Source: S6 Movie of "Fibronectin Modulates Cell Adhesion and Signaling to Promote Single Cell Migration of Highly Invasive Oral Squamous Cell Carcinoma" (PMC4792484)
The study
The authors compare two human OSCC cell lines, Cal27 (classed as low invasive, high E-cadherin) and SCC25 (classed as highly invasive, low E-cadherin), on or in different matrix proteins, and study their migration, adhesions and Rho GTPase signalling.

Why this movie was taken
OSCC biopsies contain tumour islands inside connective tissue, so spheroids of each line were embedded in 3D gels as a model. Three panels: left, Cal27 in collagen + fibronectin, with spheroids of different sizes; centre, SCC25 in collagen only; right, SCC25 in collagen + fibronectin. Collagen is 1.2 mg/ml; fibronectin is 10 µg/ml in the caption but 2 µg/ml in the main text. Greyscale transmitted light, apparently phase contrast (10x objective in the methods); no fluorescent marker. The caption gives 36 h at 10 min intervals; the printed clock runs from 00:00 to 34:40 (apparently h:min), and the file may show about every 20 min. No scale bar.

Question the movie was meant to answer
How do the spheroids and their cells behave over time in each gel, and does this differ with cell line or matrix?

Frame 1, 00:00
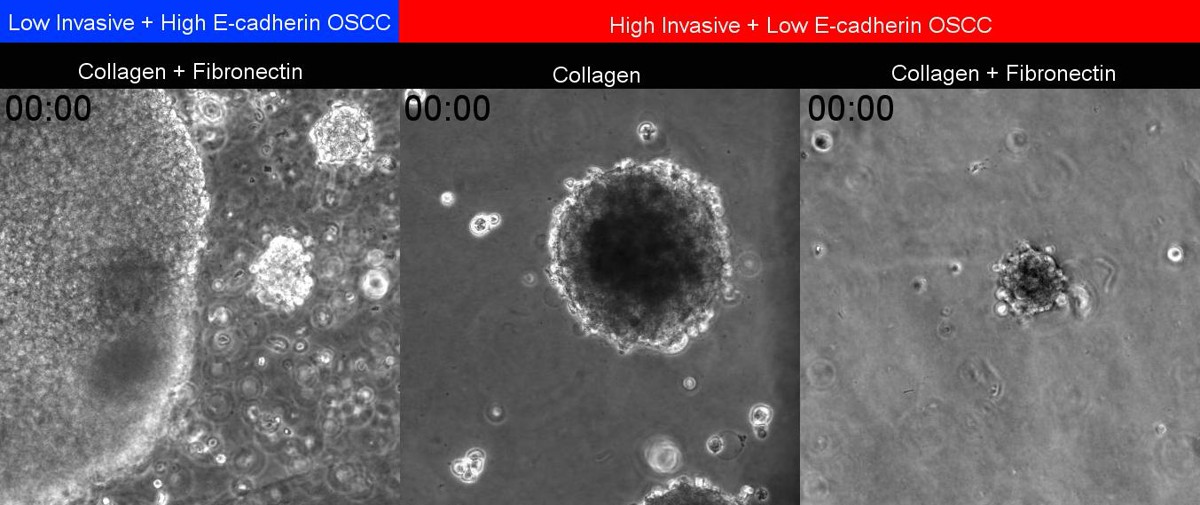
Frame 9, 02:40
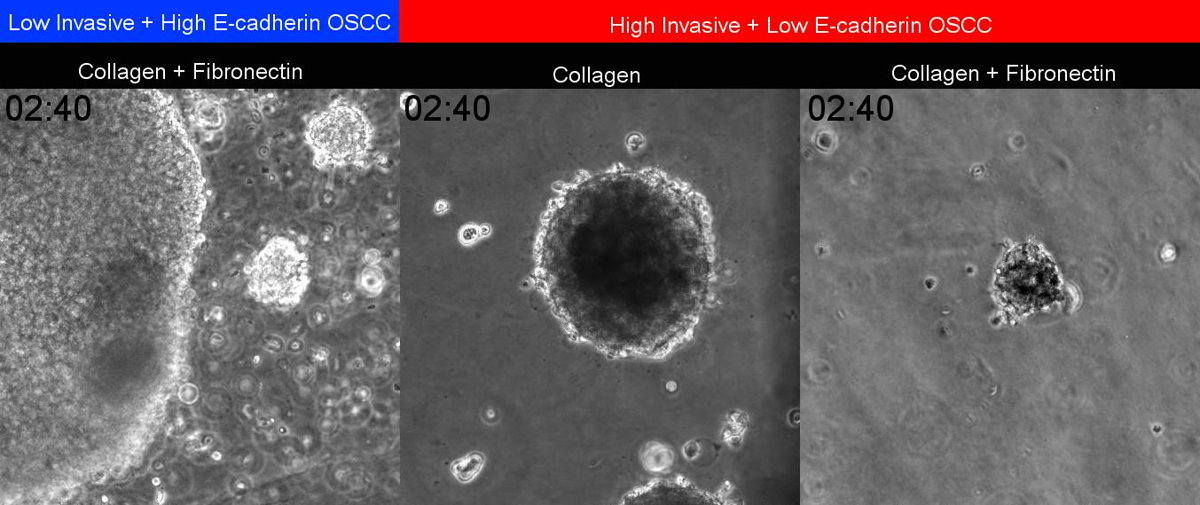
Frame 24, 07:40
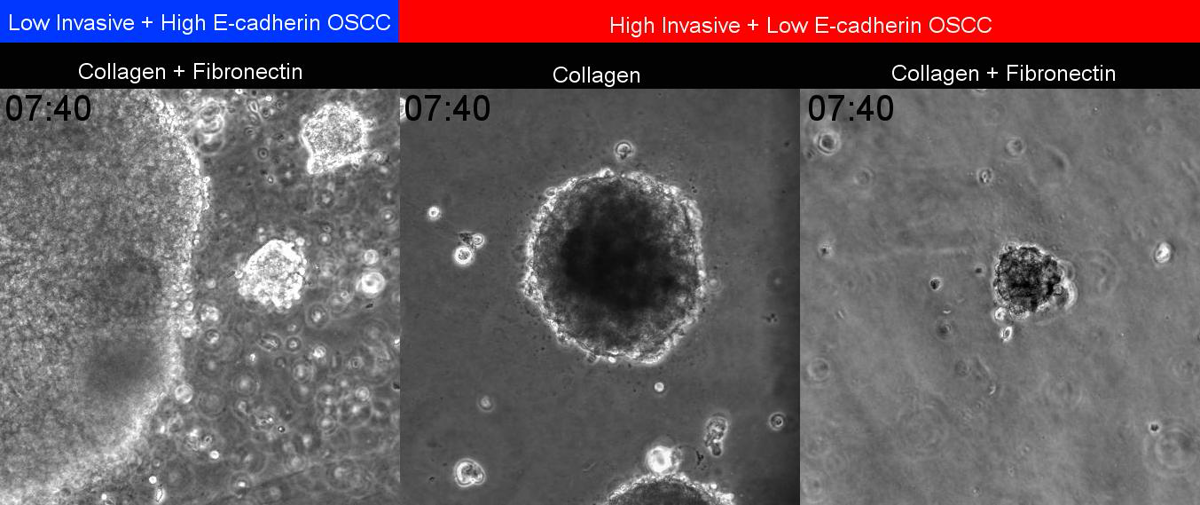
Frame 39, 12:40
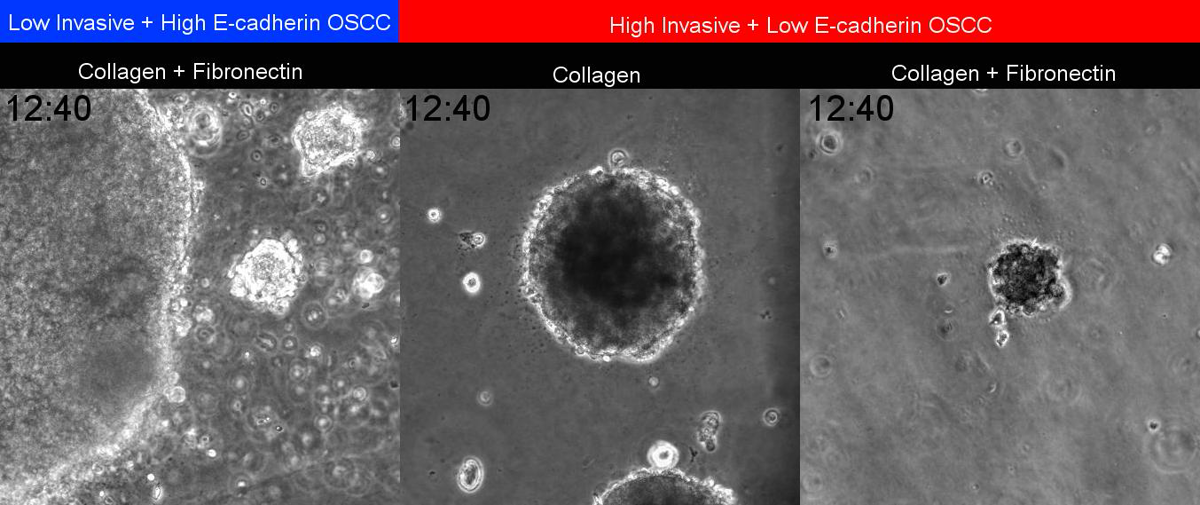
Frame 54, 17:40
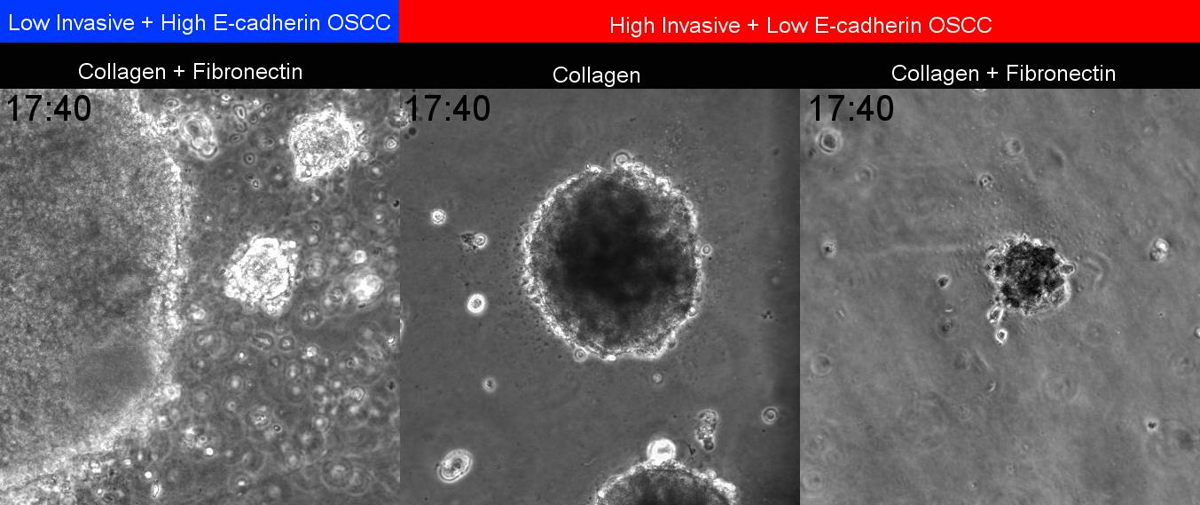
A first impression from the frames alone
A separate cell closes a gap and joins the collagen-only SCC25 spheroid. Seen: at 00:00 a rounded cell lies outside the upper rim with gel between. The gap narrows over the next hours, the cell touches the rim by about 11:40 to 12:40, and by about 18:20 to 20:20 it can hardly be told from other rim cells. The notes follow only cells leaving. Inference: this spheroid also takes cells in, by traction on shared collagen, cell crawling followed by re-adhesion, or chance contact. If so, its lack of outward spread could be a balance of capture and release, which matters for reading 'collagen does not support escape'.

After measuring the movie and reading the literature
Shrinking gel carries a loose cell to spheroid
One loose cell beside a cancer-cell ball in collagen ends up against or over its edge, mostly because the surrounding gel moves inward and carries it, with no proof that the cell joins the ball.

Does a loose cell join the SCC25 spheroid in plain collagen? What cannot be tested comes first: there is no z-stack, no cell label and no contractility control, so contact, adhesion and the driving force stay unproven.

The approach is real for the 1 cell named. With the spheroid registered, its distance from the centre falls from 122 to 104 px between 00:00 and 13:00, about one cell diameter, then levels off. The gap closes at roughly 11-14 h. Stage drift is removed by registration, and the rim bulges slightly outward beneath the cell.

The cell does not move alone. Of 179 sub-cellular specks around the main spheroid, 166 move inward over the same period. They give about 6% convergence in both axes while the spheroid's radius rises, so magnification is not the cause. Near the cell, 20 of 22 specks move inward at a median 0.37 px per frame, against 0.51 for the cell. The method recovers an imposed 6% shrink as 5.5% and reads near zero in 4 of 4 panels of dispersed cells. The other S6 panels give about 2% (SCC25 with fibronectin) and no two-axis convergence (Cal27). With one gel each and very different spheroid sizes, no claim about fibronectin or cell line follows.

I infer that gel movement supplies most of the approach. Three measurements limit this. The cell outruns its neighbours to frame 40, leaving room for some crawling or a depth difference. An affine flow field predicted under half of its path. And the inward rate does not fall with distance, with a convergence point off the spheroid's centre, so simple traction by this spheroid is not demonstrated; the second spheroid or bulk compaction may contribute.

'Joins' goes too far. The cell goes out of focus on reaching the rim. It is hard to separate at frames 74-84, but a ringed outline is visible again up to the last frame. A balance of capture and release has no support: no released cell was seen to return.

In the passages read, the paper reports only proliferation and escape for S6; Figs 1 and 6 show no spheroids. Inward gel displacement around spheroids is well known, in the same collagen strength (PMC7192581) and around expanding spheroids (PMC11069407). What is left is one more example, with a practical lesson: correct cell positions for gel motion before scoring migration.

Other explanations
1. Cell crawls to the spheroid. For: extra -0.15 to -0.21 px/frame over nearby specks, frames 1-40, with confidence intervals excluding zero. Against: cell remains round, path shared with specks; depth difference, steeper near-rim strain or tracker error on a changing ring pattern could give the same. Main cause 12%; minor contribution about 35%.
2. Projection overlap without contact. For: the cell defocuses as it meets the rim, 10x 0.25 NA, no z-stack, neighbours change focus over time. Against: rim cells form a mound at the site. Overlap rather than true contact about 45%. This rival concerns the end point, not the approach.
3. Adhesion or incorporation. For: it stays there for the last ~14 h and is hard to separate in frames 74-84. Against: a round out-of-focus outline is again visible to frame 115. About 25%.
4. Rim movement or stage drift alone. Drift excluded by registration; rim advance is a partial contributor. About 5%.
5. Magnification or display change. Spheroid radius rises while distances shrink. About 1%.

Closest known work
Nearest: PMC7192581 (passages opened). Spheroids and tumoroids in 1.2 mg/ml collagen, low-power brightfield; approximately radial inward gel deformation, marker paths followed for hours. Same: collagen strength and inward-carried marks. Differs: other cell types, added beads, deformation modelled as radial, while mine is off centre and flat with distance; no bystander cell in the passages read.
PMC11069407 (passages opened): glioma spheroids in 1 mg/ml collagen; gel contracts toward the spheroid before invasion even when the spheroid expands. Same: inward gel with a non-shrinking spheroid. Differs: cells, beads, no bystander.
PMC11078555 (passages opened): breast spheroids pull the collagen network toward themselves. Spheroids lie on the network.
Title/abstract only: PMC7854660, PMC4896628, PMC8358442 (coalescence in suspension).
Left as new: only that one loose SCC25 cell was carried to a spheroid edge in this published movie.

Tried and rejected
Block-matching affine flow: residual 2-3 px, predicts under half of the approach; kept as evidence against, replaced by speck tracking. Bounding-box segmentation: jumped on merging with neighbours. Phase correlation failed, replaced by template registration. Radial-decay and centring test: did not support simple traction by the main spheroid. Possible further joining events: right-rim ghost cell loses identity and a rim-side cell seen from frame 46 remains outside to frame 115; a bright ball above the second spheroid abuts it and changes shape. 0 counted as proven joining.

